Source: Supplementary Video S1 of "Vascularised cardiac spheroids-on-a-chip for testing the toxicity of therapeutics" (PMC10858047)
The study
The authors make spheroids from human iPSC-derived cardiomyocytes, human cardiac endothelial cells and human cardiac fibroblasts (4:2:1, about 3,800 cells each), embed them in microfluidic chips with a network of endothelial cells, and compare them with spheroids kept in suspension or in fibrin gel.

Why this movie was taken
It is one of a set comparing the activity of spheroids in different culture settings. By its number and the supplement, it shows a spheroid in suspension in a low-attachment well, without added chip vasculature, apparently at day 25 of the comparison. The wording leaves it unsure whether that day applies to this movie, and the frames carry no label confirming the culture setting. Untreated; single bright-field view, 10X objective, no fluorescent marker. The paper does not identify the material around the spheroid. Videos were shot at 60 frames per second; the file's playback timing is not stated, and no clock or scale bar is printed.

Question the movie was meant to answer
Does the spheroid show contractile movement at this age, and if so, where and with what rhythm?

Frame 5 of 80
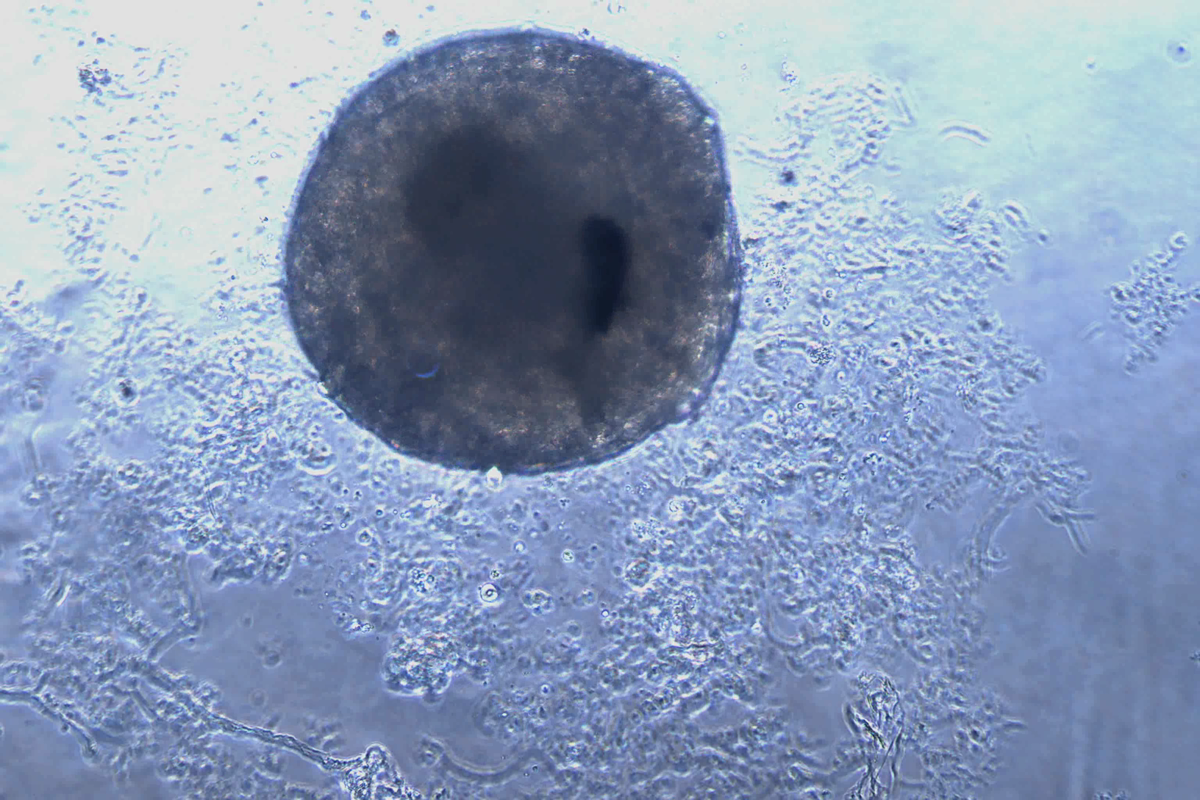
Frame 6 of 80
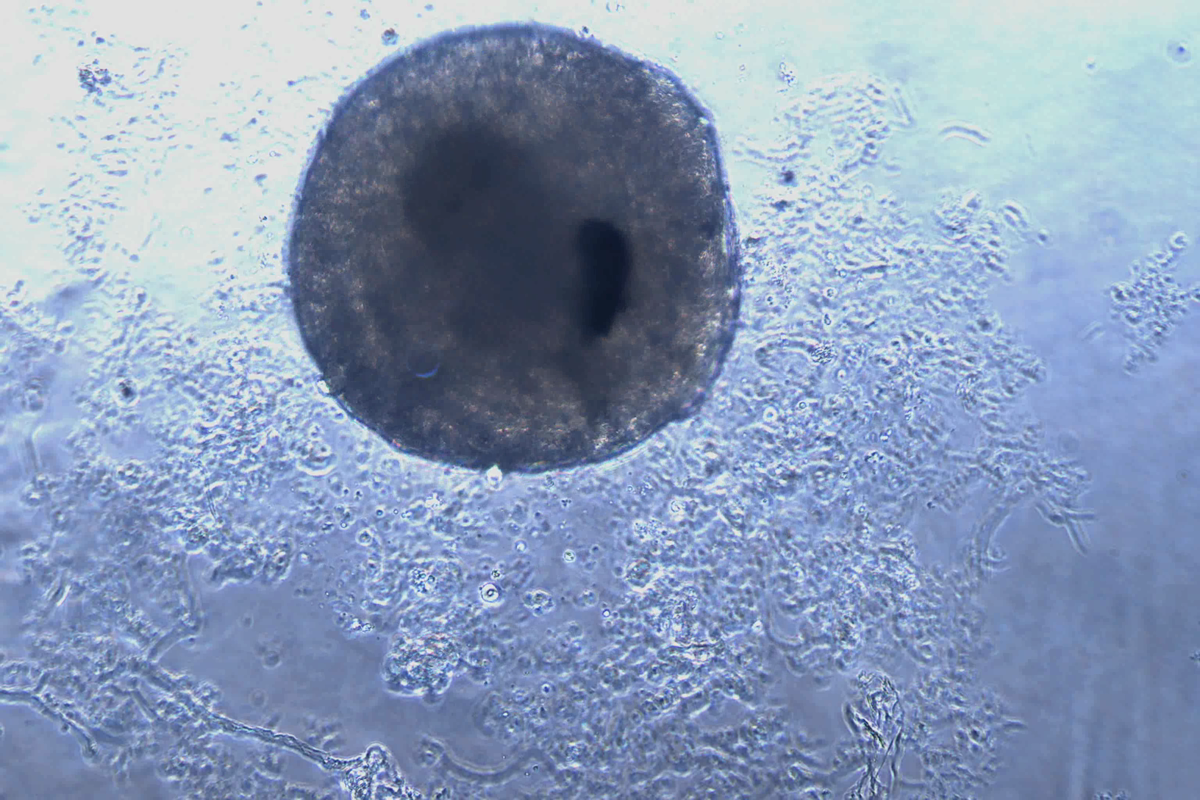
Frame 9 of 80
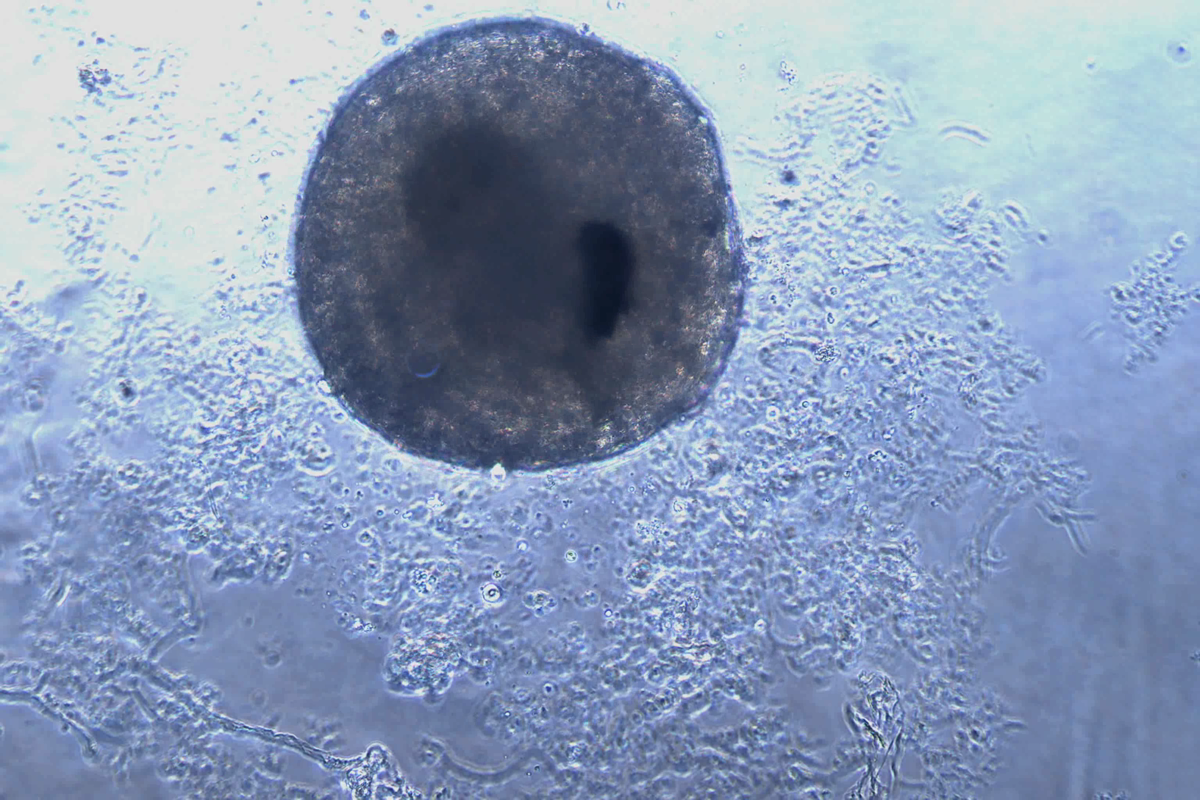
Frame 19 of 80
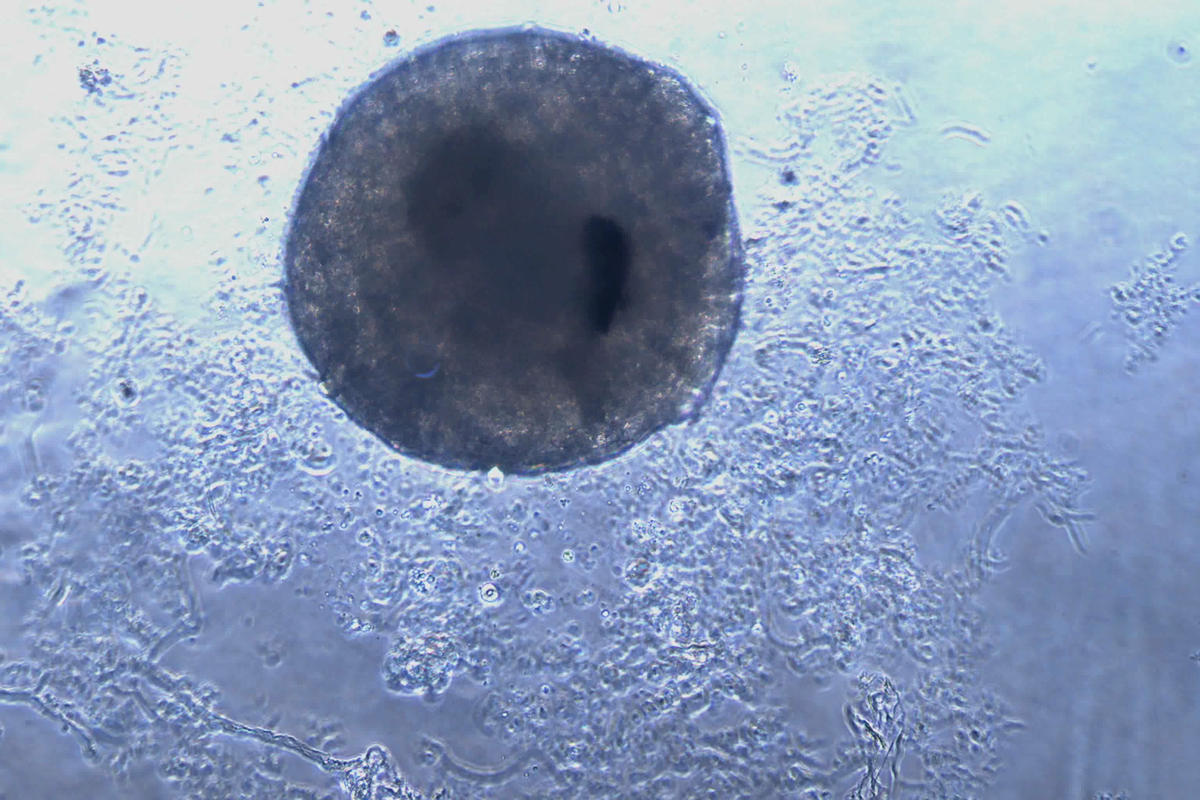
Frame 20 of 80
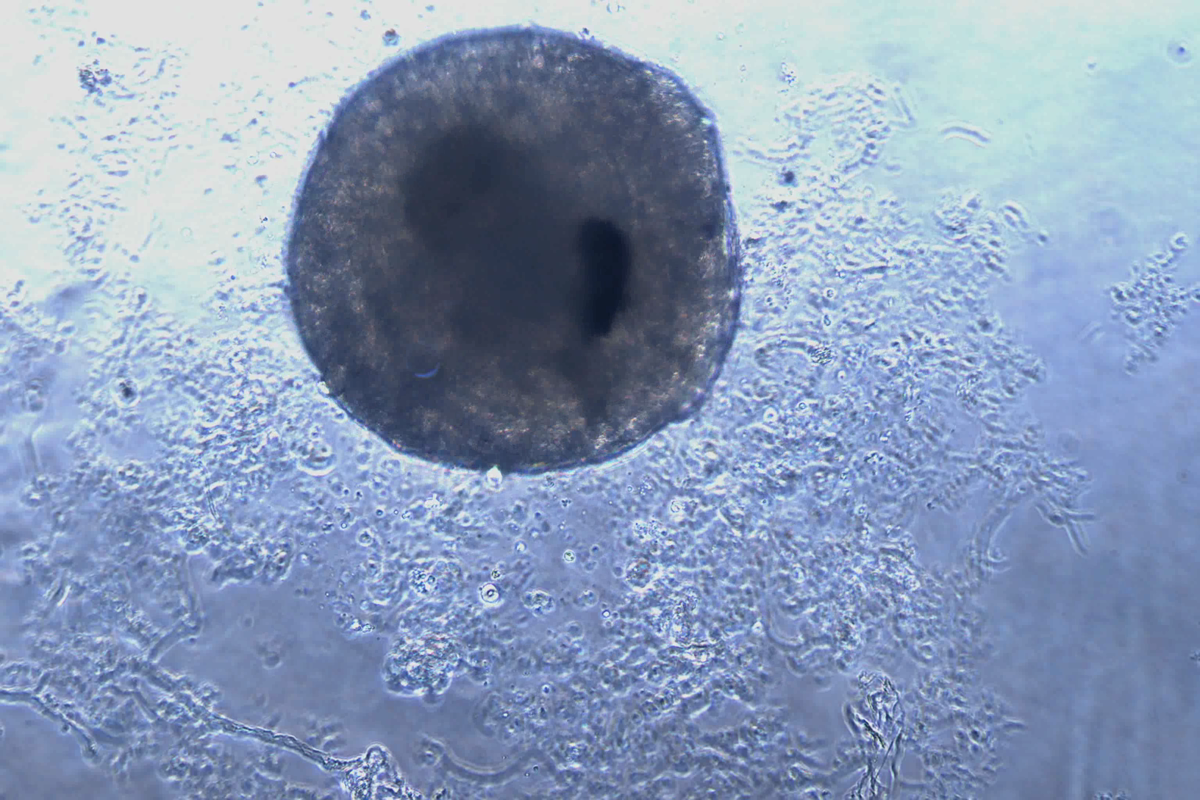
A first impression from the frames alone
The dense patch narrows far more than the tissue strains, in the direction the spheroid widens. Seen: at frames 5, 19, 32, 53 and 73 the patch becomes clearly thinner across, roughly a tenth or more by eye, then broadens early in recoil. The spheroid widens by only about 2% in that same direction. Inference: uniform deformation cannot give a change of opposite sign and larger size. The patch may be a plate-like inclusion tilting or rolling about its long axis, a fold that closes, or soft tissue locally squeezed. If it tilts, it reports out-of-plane twisting that the outline does not show. Changing focus or overlying tissue at its edge could also make it look narrower.

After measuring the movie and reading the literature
Dark patch in beating spheroid narrows every beat
On each of five beats in one movie, a dense dark patch inside a heart-cell spheroid looks about one-sixth narrower while the spheroid widens by about 3% in the same direction; whether the patch is squeezed, closes like a fold or tilts cannot be told from this view.

What cannot be told comes first. The movie is one projection with one distinct image per peak, and no volume or section exists. The mechanism and the identity of the patch (mineral, debris, dead tissue, dense living cells) are untested. None of four other movies opened has such a patch, so everything below concerns one spheroid.

Seen: a compact, very dark patch near the spheroid's right side thins on 5 of 5 beats. Its half-maximum width falls from 48.05 px (rest sd 0.16) to 39.5-41.3 px, a loss of 14-18%, at frames 5, 19, 32, 53 and 73. Both edges move inward. In the same rows the spheroid widens by 3.1-3.5%, and the two signals mirror each other (r = -0.97). The first reader's observation is confirmed.

A simple imaging artefact is unlikely. Blurring a resting frame leaves half-maximum width equal or larger and strongly softens the edges, whereas the real edges soften by 2-10%; haze does not change the width, and static debris stays sharp. Tissue softness also outlasts the narrowing in 5 of 5 beats, so softness is not its cause. A more complex optical effect in scattering tissue keeps about 15%.

The interpretation is only partly supported. 'Uniform deformation' is a weak null, because tissue here deforms very unevenly: local sideways strain ranges from about -8 to +9% (5th to 95th percentile) over 80 px. Beside the lower half of the patch, the flanks approach each other by about 10 px, enough to hold the patch's own loss. That favours local squeeze or a closing fold, about 45%. Against it, the flanks beside the upper half hardly converge although the patch narrows there too, integrated darkness drops about 23% rather than being kept, and the faint dark band below does not darken.

Tilt of an obliquely standing body, about 40%, would explain the small length change, the lost darkness and the upper half; the faster recovery than the outline in 5 of 5 beats is compatible with it. Against it, no rotation was observed and the patch gets slightly lighter, not darker.

The paper counted beats without image processing and plots only rates. The nearest paper opened, on uneven local strain in cardiac microbundles, makes uneven motion a known kind of result; only the inclusion is new, and seven searches found no match. Modest interest: outline or rate measures miss this internal motion. Fast volumetric imaging would decide.

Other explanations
B. Tilt or out-of-plane shear of an obliquely standing dense body, about 40%. For: width changes 14-18%, length a few percent; integrated darkness is not kept; narrowing recovers faster than the outline in 5/5 beats, compatible with non-linear foreshortening; explains narrowing at the upper rows without converging flanks. Arithmetic (inference): a 3-4 degree turn gives 17% only if the body already stands about 70 degrees to the image plane. Against: no rotation was observed; a body turning edge-on should look darker, yet its floor is slightly lighter; flank convergence at the lower rows needs no tilt. Softening of tissue texture does not help: it outlasts the narrowing (next line). 
C. Optical edge effect (defocus, haze, overlying bright tissue), about 15%. Against: Gaussian blur up to 12 px leaves half-maximum width equal or larger (47.9 to 50.7 px) and strongly lowers edge slopes, while measured slopes fall 2-10%; haze leaves half-maximum width unchanged; one frame after the peak 64-98% (upper) or 78-129% (lower) of the softening remains while only 18-50% of the narrowing does, 5/5 beats, so softness and narrowing separate. For: Gaussian blur is not a full model of bright-field defocus in scattering tissue; narrowing depends on level; the floor lightens. 
D. Camera shift, focus drive or lamp change, under 2%: background debris sharpness almost unchanged, about 16.85 to 16.5. 
E. Threshold artefact, under 2%: three relative and four fixed levels agree in sign.

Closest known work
Nearest: PMC10965069 (MicroBundleCompute, opened at selected passages): bright-field tracking of uneven local strain in cardiac microbundles; notes that whole-tissue measures lump local behaviour. Same: local strain differs from the whole. Differs: pillar-held bundles, no dense inclusion. What is left as new: only the inclusion's repeatable narrowing in one free spheroid. PMC13492994 (opened): uneven displacement and strain in cardiac microbundles; same difference. PMC4922542 (opened): CMEF microtissues, same three cell classes but a different stem-cell source; outer-edge motion only. PMC5618030 (opened) and PMC5805275 (opened): pixel-change measures of beating organoids; no inclusion in the passages read. PMC5343287 (opened): OCT cross-sections of beating cardiac cell sheets. Seven searches found no dense inclusion narrowing during a beat.

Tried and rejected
Bounding-box outline was replaced by sub-pixel chords. The column-height chord in a check was discarded (debris at the lower rim, sd 1.7 px); an earlier version crashed. My first claim that tissue softening supports tilt was dropped: softening outlasts narrowing. My first claim that no tracked tissue shows 17% compression was also dropped: a few pairs reach -17 to -35%, but they are sparse extremes, one at (590,360) just below the patch, and are not reliable. 638 of 1480 grid points were trackable in at least 4 of 5 beats (the grid includes points outside the spheroid and the patch). Matches scoring near 0.5 in a check and optical flow inside textureless areas were not used as strain evidence. S1's diffuse core changed in the opposite direction at some levels (+12 to +24% below 58, -1 to 0% below 65), a level-dependent, loose control. Iso-area in S2, S3 and S9 was confounded by drift and graded edges.

